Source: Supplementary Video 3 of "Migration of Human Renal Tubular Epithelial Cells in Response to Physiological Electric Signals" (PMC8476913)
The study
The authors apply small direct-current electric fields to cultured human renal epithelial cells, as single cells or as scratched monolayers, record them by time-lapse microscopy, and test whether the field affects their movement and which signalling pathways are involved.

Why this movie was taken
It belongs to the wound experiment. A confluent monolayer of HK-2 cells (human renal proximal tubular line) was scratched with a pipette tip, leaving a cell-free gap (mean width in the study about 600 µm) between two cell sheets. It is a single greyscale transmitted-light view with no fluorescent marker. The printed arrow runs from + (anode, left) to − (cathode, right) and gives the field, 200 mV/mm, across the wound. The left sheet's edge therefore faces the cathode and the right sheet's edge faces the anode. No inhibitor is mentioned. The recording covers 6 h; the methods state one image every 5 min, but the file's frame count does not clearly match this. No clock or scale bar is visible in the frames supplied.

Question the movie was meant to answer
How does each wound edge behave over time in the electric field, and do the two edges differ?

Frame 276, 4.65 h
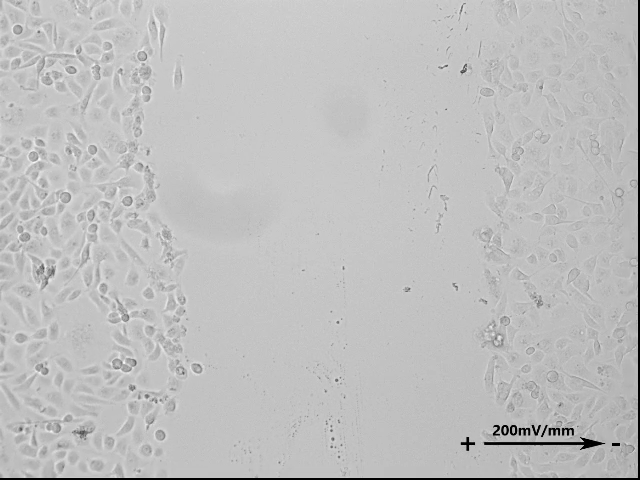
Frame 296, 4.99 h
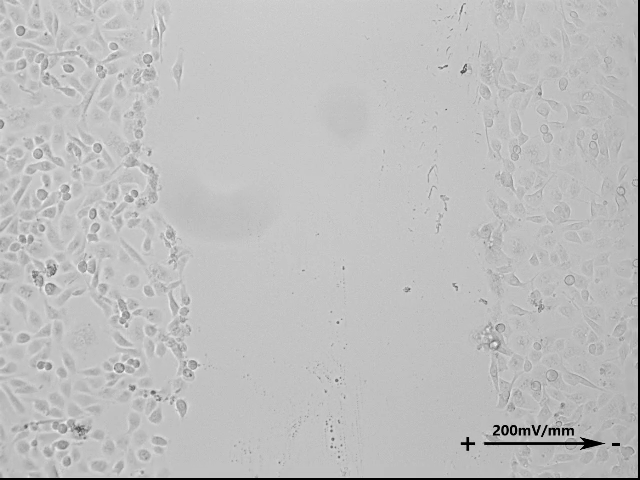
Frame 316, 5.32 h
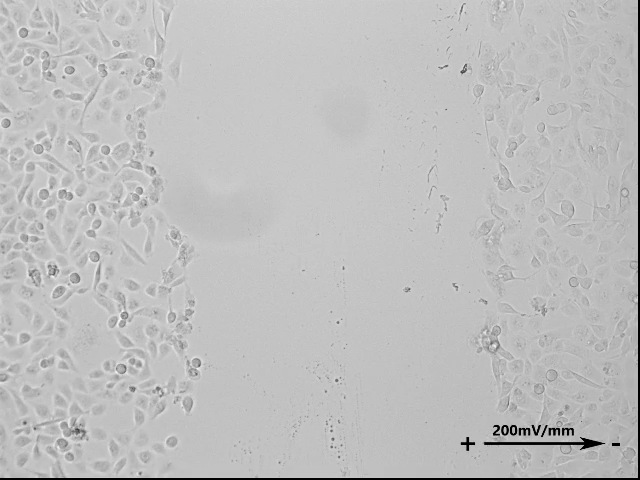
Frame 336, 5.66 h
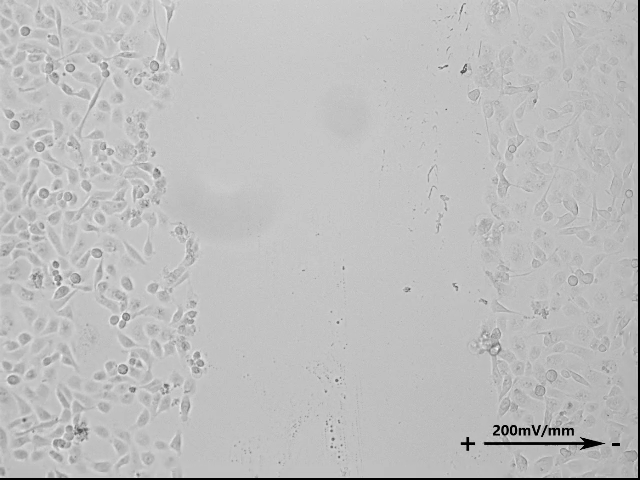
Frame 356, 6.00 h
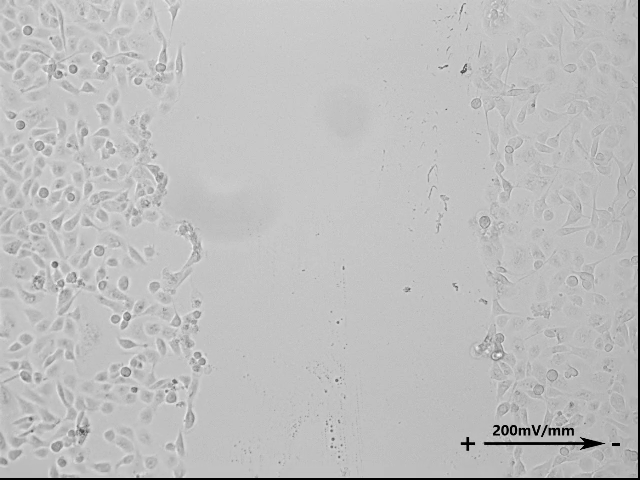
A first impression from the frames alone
The cathode-side interior turns toward the cathode while its own margin holds. Earlier tracking in this movie: cells behind this edge flow anodally until about 4.3 h, slow, then lean slightly cathodally, while edge cells hold or still push into the gap. Inference: the sheet may contain two populations, margin cells obeying the free-edge cue and followers obeying the field. Edge and followers would then pull apart, stretching or thinning the zone between them. The contrast on this side is poor and few cells can be tracked, so the reversal is tentative.

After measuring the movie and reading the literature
Wounded sheet's interior turns while edge stalls
In one scratched human kidney-cell layer in an electric field, most tracked cells deep behind the edge that faces the anode (22 of 31) drifted towards the cathode in the last 75 minutes or so, while cells at that edge, which had been moving the other way into the wound, came almost to a stop.

The needed control comes first: no field-off wound movie is available, and there is one wound, so whether the field causes what follows is untested.

Seen. The sheet facing the anode splits by depth. The film is 72 images at 5 min; after drift correction, debris in the gap is still to 0.16 µm/h. For about an hour neither margin nor interior moves much. From 1.2 to 3.5 h every tracked margin cell moves into the wound (0 of 16, then 0 of 18 cathodal), at about 9 µm/h, while cells at least 130 µm behind show no clear direction (13/29, 20/31). At 3.5-4.7 h 21 of 30 interior cells move cathodally and 16 of 20 margin cells still move anodally. At 4.7-5.9 h it is 22 of 31 interior cells, at +7.9±2.1 µm/h, and the margin is nearly still, 11 of 23. The edge outline stops at about 4.2 h.

The effect is real but modest. Nine of 31 interior cells go the other way. Including cells 110 µm deep gives 27/41, P 0.06, and a 4.2-5.9 h window gives 20/29, P 0.06. Measured from the moving edge, clear cathodal drift exists only beyond about 160 µm and only in the last phase (8/9 row bands at 160-220 µm). Onset is 3.6 h with an interval of 2.7-4.9 h. The deep zone starts from rest; it does not reverse. Cells nearer the edge lose their anodal motion without a secure reversal.

Inferred. A free-edge drive fading with depth, against a cathodal drive that grows, explains this best. The opposite sheet's interior also speeds up cathodally near 3.6 h, but there both cues agree and motion begins earlier, so it is only partial support. Pull from an unseen far edge and chance regional flow remain open. Two populations, tension and thinning are not shown: texture-free area is about 1% on both sides.

The paper measures edges only and outlines this very field in Figure 3 and Supplementary Figure 5. An unchanged right edge can thus conceal an interior moving the other way. The nearest opened work, on MDCK sheets, already describes edges competing with the field command, and edges responding less than bulk is noted widely. What is new is the case and its timing. A lag relative to isolated cells is possible but weak: 10 of 15 isolated HK-2 cells are cathodal in hour one.

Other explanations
1. Stage drift, focus or magnification. Against: debris static to 0.16 µm/h, both halves of the gap agree. <3%.
2. Pull from an unseen far edge, with or without field. Methods: twelve wounds on a 10 x 22 mm sheet, so the strip may be about 1 mm wide (inference). For: late onset, strongest deepest. Against: nothing decisive; left-sheet motion does not exclude it. About 17%.
3. Regional flow or swirl by chance. For: one wound, y flow of 2-3 µm/h at 2.3-4.6 h, borderline counts under looser limits. Against: 8/9 row bands at 160-220 µm depth. About 15%.
4. A change in current near 3.6 h: no current log; would be a variant of the field reading.

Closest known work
Nearest opened: PMC8962779 (passages; Wolf 2022), electrically driven MDCK renal sheets, edges and bulk analysed separately, 'external commands compete with the strong outward migration program of epithelial tissue edges'. Same: edge-versus-bulk competition in renal epithelium. Different: their trailing edge obeyed the command during stimulation; here the anode-facing margin moved against it and then stalled.
PMC10925272 (passages): model of cue competition, all edges slower than bulk; cites Cohen 2014 for weaker edge response.
PMC8307614 (passages; Shim 2021): keratinocytes; edges less responsive than bulk 'noted in several prior electrotaxis studies'; more collective tissues respond less.
Not opened: PMC11186957, PMC10896364 (search hits only); Cohen 2014 (known here only by citation).
Left as new: the case itself, a depth split behind the anode-facing edge of one HK-2 scratch wound, with its timing.

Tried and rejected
Withdrawn from my first draft: that both interiors move only after 3.5 h (the left moves from about 1.3-2.4 h), and that isolated cells respond promptly as a firm result (10/15 in hour one; the earlier 20.9 px/h of a check averaged windows without drift correction, the per-cell corrected value is 7.2).
First depth analysis near the right border was contaminated by the dark frame in the contrast normalisation; repeated on cropped images.
Segmentation tracking of Video 1 gave few tracks, replaced by a check. Video 2 (HEK-293) hour one 9/12 cathodal, another cell line, used only as a context.
Texture-free area gave no thinning specific to this side.
Further searches found no closer paper.

